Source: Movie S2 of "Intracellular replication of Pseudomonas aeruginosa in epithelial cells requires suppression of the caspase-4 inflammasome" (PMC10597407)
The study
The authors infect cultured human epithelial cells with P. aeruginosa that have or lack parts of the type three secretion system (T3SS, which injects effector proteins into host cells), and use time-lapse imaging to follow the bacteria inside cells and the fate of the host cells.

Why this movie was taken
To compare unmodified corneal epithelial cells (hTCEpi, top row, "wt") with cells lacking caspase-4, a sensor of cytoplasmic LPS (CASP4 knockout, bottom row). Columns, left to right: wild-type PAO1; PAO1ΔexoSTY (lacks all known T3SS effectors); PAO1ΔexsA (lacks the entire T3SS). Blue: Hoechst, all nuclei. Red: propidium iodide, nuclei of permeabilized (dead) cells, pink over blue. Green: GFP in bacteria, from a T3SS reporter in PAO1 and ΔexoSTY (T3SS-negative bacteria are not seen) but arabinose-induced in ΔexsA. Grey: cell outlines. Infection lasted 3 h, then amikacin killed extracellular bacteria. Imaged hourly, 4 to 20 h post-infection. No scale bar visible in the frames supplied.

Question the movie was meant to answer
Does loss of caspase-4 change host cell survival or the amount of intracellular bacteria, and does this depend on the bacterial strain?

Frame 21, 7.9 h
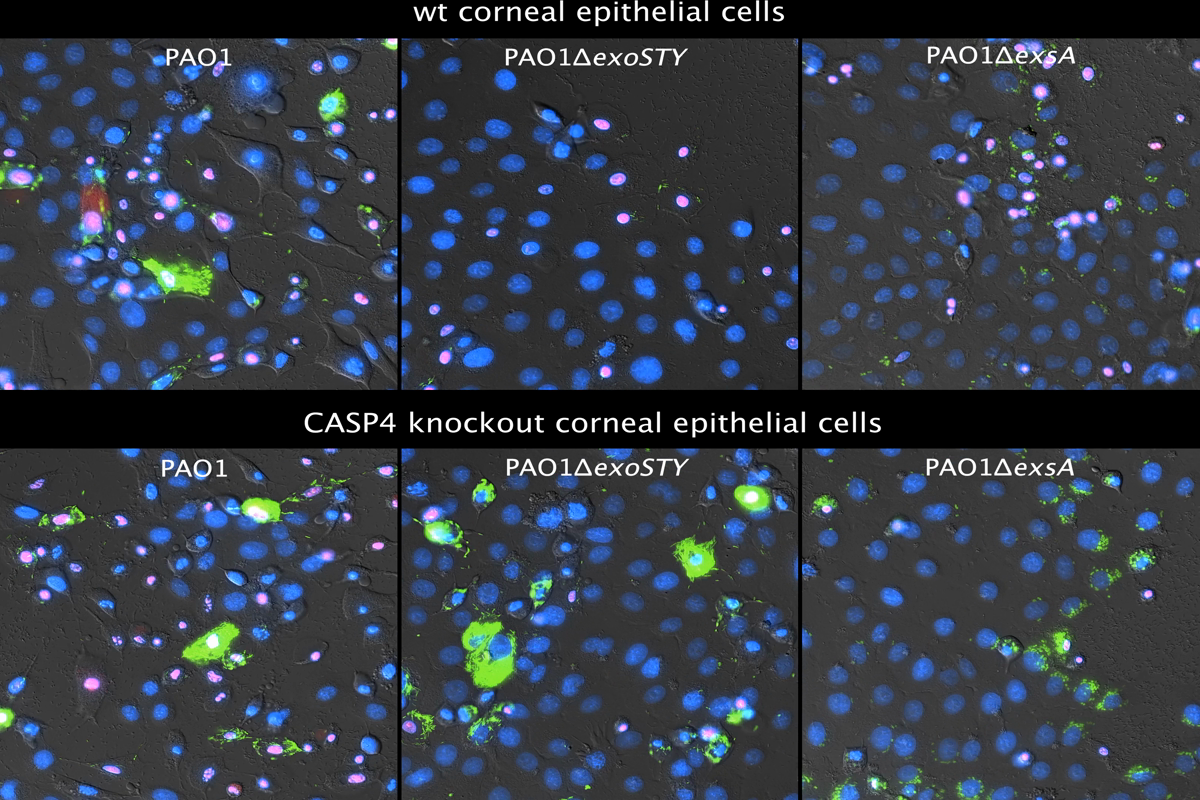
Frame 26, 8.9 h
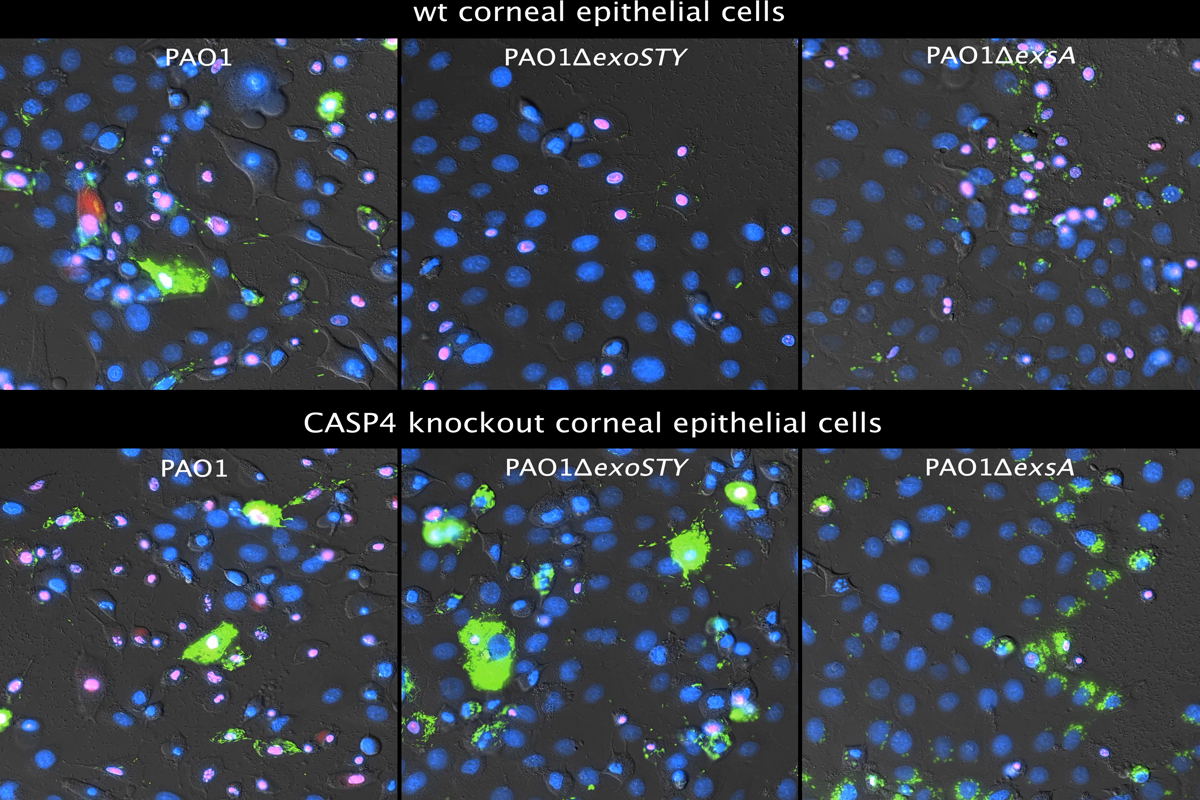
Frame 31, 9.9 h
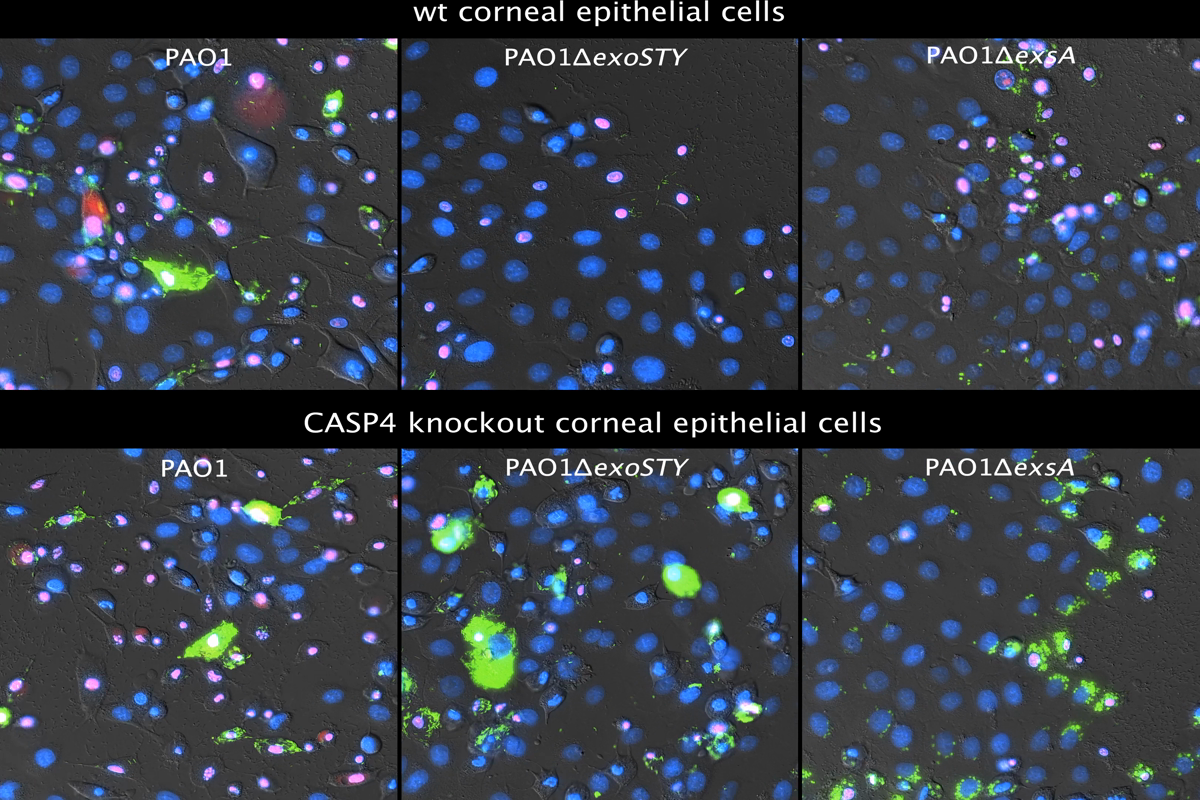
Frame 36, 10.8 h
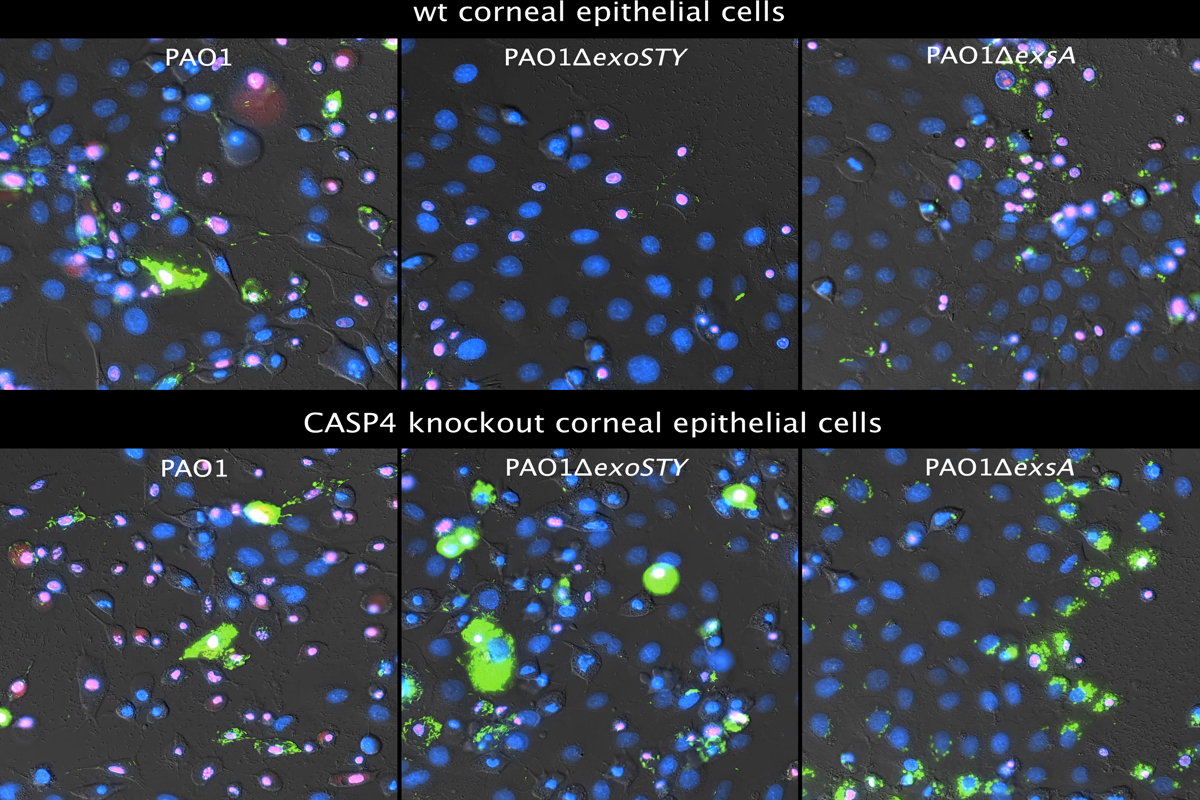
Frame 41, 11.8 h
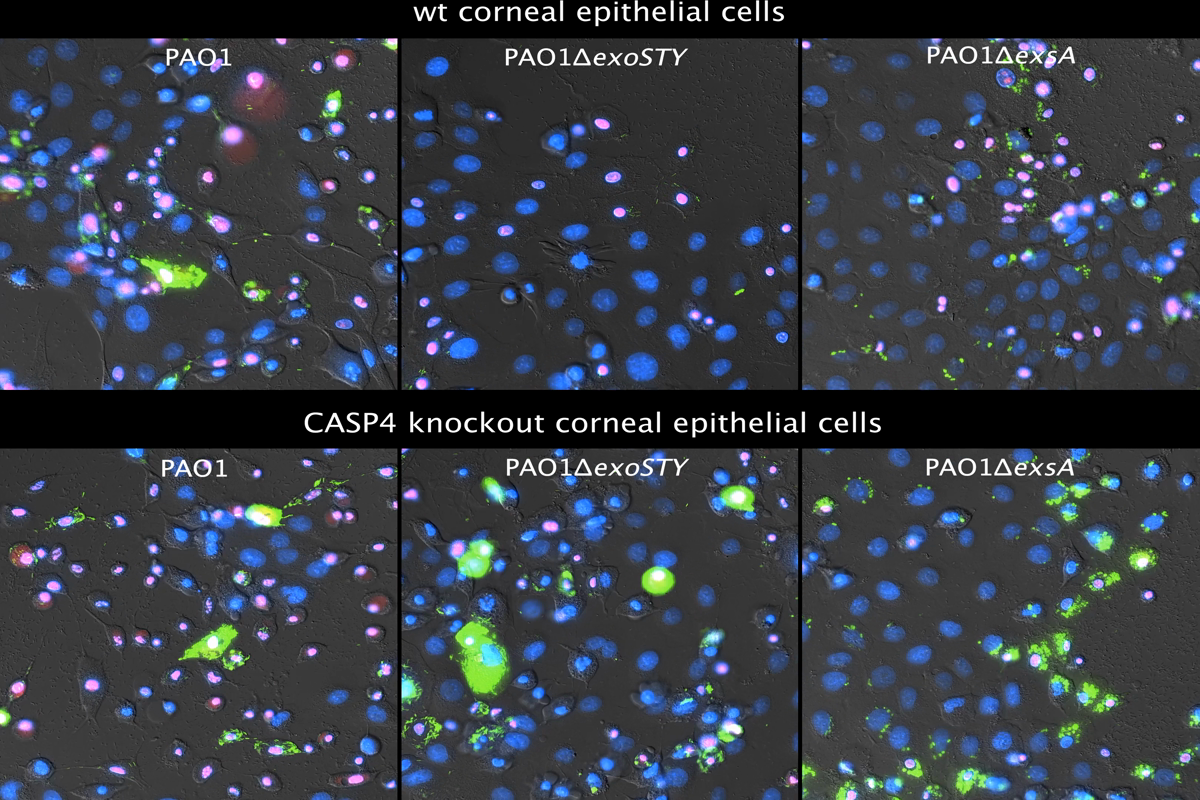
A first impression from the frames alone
Bacteria-packed knockout hosts drift together and end in a pile with permeable nuclei. Seen: between about 8 and 17 h the loaded host near the upper left moves by roughly three nuclear diameters (by eye) toward the large two-lobed host. The packed sphere also shifts by two to three nuclear diameters in the same general direction. The packed host near the upper right stays roughly in place, so whole-field drift does not explain this. By 16-20 h the left-hand hosts lie close together, with many permeable nuclei crowded around them. Established: in other epithelia infected with bacteria, uninfected neighbours can squeeze infected cells into mounds. Inference: without caspase-4, loaded cells survive long enough to be herded or pulled together, a possible second line of defence or a way to concentrate and shed bacteria. Passive rolling of weakly attached cells is the main alternative.

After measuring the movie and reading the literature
Two bacteria-packed cells drift; one joins another
In one field of caspase-4-lacking corneal cells, two of four tracked bacteria-filled cells moved several nucleus-widths and one of them met another; nearby cells did not close in on them, but the right half of the sheet moved left, so the cause is unsettled.

The cause of this motion is not settled by the movie: attachment, force and height cannot be measured, and the other fields of this condition were not supplied.

Cells lacking caspase-4 survive longer with the effector-less Pseudomonas mutant inside and fill with bacteria. The first reader saw such cells drift into a heap and proposed herding by neighbours.

The motion is real for 2 of 4 packed hosts. Over 8-17 h the upper-left host moved 89.5 px and the sphere 83 px; two others moved 12 and 14 px. A second tracking method agrees. That is about 3.5 to 5 nuclear diameters, more than any other tracked nucleus (maximum 69 px). Only 1 of the 2 movers joined the two-lobed host; the sphere stopped about 162 px away and then backed off. Crowding by permeable nuclei is not shown: 8 of 18 near the pile against 35 of 77 elsewhere, or 14 of 18 against 44 of 77 with another threshold, neither significant.

Herding has mixed evidence. Nearby nuclei did not close in: 8 of 16 within 80 px of the two-lobed host moved toward it, and 4 of 13 at the pile. But the right half of the field moved left by 29 px on average, and 25 of 30 distant nuclei approached the host, a high score among possible centres (97th percentile). That score is a broad plateau, as expected from a general leftward shift, and other fields also shorten along one axis. My first test had missed this flow, because it removed the median motion.

The shared flow accounts for part of the motion. Twelve of 13 neighbours of the sphere went its way, by 26 px; 7 of 8 neighbours of the upper-left host did, by 11 px. After subtracting a linear flow, 84 and 60 px remain, more than for any of 75 other nuclei. Loosened cells carried by a shifting sheet is my preferred explanation at about even odds. Rounding and movement coincide clearly in only 1 of 4 hosts: the sphere rounded by 10 h and stepped then, but took an equal step at 13-14 h, and a compact host stayed put. Pulling by threads and active crawling remain open.

Dependence on caspase-4 is untested, since the wild-type field has no packed hosts. In HeLa cells packed hosts drift with little convergence.

The paper shows stills of the two-lobed host to 9 h and plots survival and bacterial area, not motion (also). Coordinated mounding is known for Listeria, and detached nuclei are filtered out in this group's assay. What is left is two moving cells in one field.

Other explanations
1. Pulling by threads or by contracting, touching cells, about 20%. For: at 7 h a bacteria-filled thread runs from the upper-left host roughly along its later path, and thin cells touch it at 9-11 h; excess displacement over the flow. Against: the thread is gone by 9 h, before the fast steps; seen for 1 of 2 movers. Not testable: force.
2. Herding (mounding) by uninfected neighbours, about 12%. For: 25 of 30 nuclei 160-330 px from the two-lobed host moved toward it, mean 24.2 px, 97th percentile of grid centres. Against: within 80 px only 8 of 16 moved inward (mean 0.5 +- 3.8 px); at the pile 4 of 13 within 80 px (mean -5.6 +- 3.4). The far ring samples mainly the right half and the score is a broad plateau (about 20-24 px for y = 104-272), so general leftward flow explains it as well; for all distances the host is only at the 78th percentile. My first test (median flow removed) had hidden this regional flow.
3. Active crawling by living packed cells, about 15%. For: 0 of 75 nuclei have a larger residual; straight upper-left path. Against: no leading edge seen; 2 of 4 packed hosts stay; sphere later backs away.
4. Registration or tracking artefact, about 3%: two tracking methods agree, two hosts in the same field stay.
Caspase-4 dependence of the motion is untested: the wt + exoSTY field has no packed hosts.

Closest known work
Nearest opened: PMC9257086 (first part). Uninfected MDCK cells move in a coordinated way to a Listeria focus, squeeze and extrude infected cells from about 16 to 24 h; it summarises the authors' 2021 mounding paper, which I did not open. Same: infected cells end in a heap and some neighbours move that way. Different: confluent sheet, foci of hundreds of cells; here single packed hosts in a dying, gapped sheet, and no inward flow within 80 px. Left as new: only that 2 of 4 Pseudomonas-packed caspase-4-null hosts travelled 80-90 px in one field.
PMC8853526 (opened by keyword): the same assay's analysis removes 'out of focus (detached) nuclei', so detachment was known; no drift in the passage seen.
PMC13367040 and PMC7179941 (keyword only, no match, checks, so uninformative; the abstract of PMC7179941 concerns epithelial caspase-1/11 and shedding of Salmonella-infected cells).
Abstract only: PMC11852777 (measles infectious centres detach alive), PMC6703432 (Pseudomonas twitching in cells).

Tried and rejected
Whole-panel drift: too small and inconsistent. First inward-flow test in 1 h steps with median flow removed: nothing around hosts (30-80 px: upper-left -11.2, sphere 3.9, two-lobed 0.9, pile 3.5; random centres 1.8, SD 7.0), but it could not see a regional shift; replaced by whole-interval tracks without that subtraction, which found leftward flow. Rounding as the trigger: clear in 1 of 4 hosts. PI enrichment: sign depends on threshold, never significant. Spacing index as specific to this field: rejected, since the knockout + exsA field falls more (1.49 to 1.15 against 1.44 to 1.22). Linear flow explains 49% of x and 8% of y variance, so it is a rough correction. Host positions are hand-linked; signal near saturated GFP is mixed with blue.

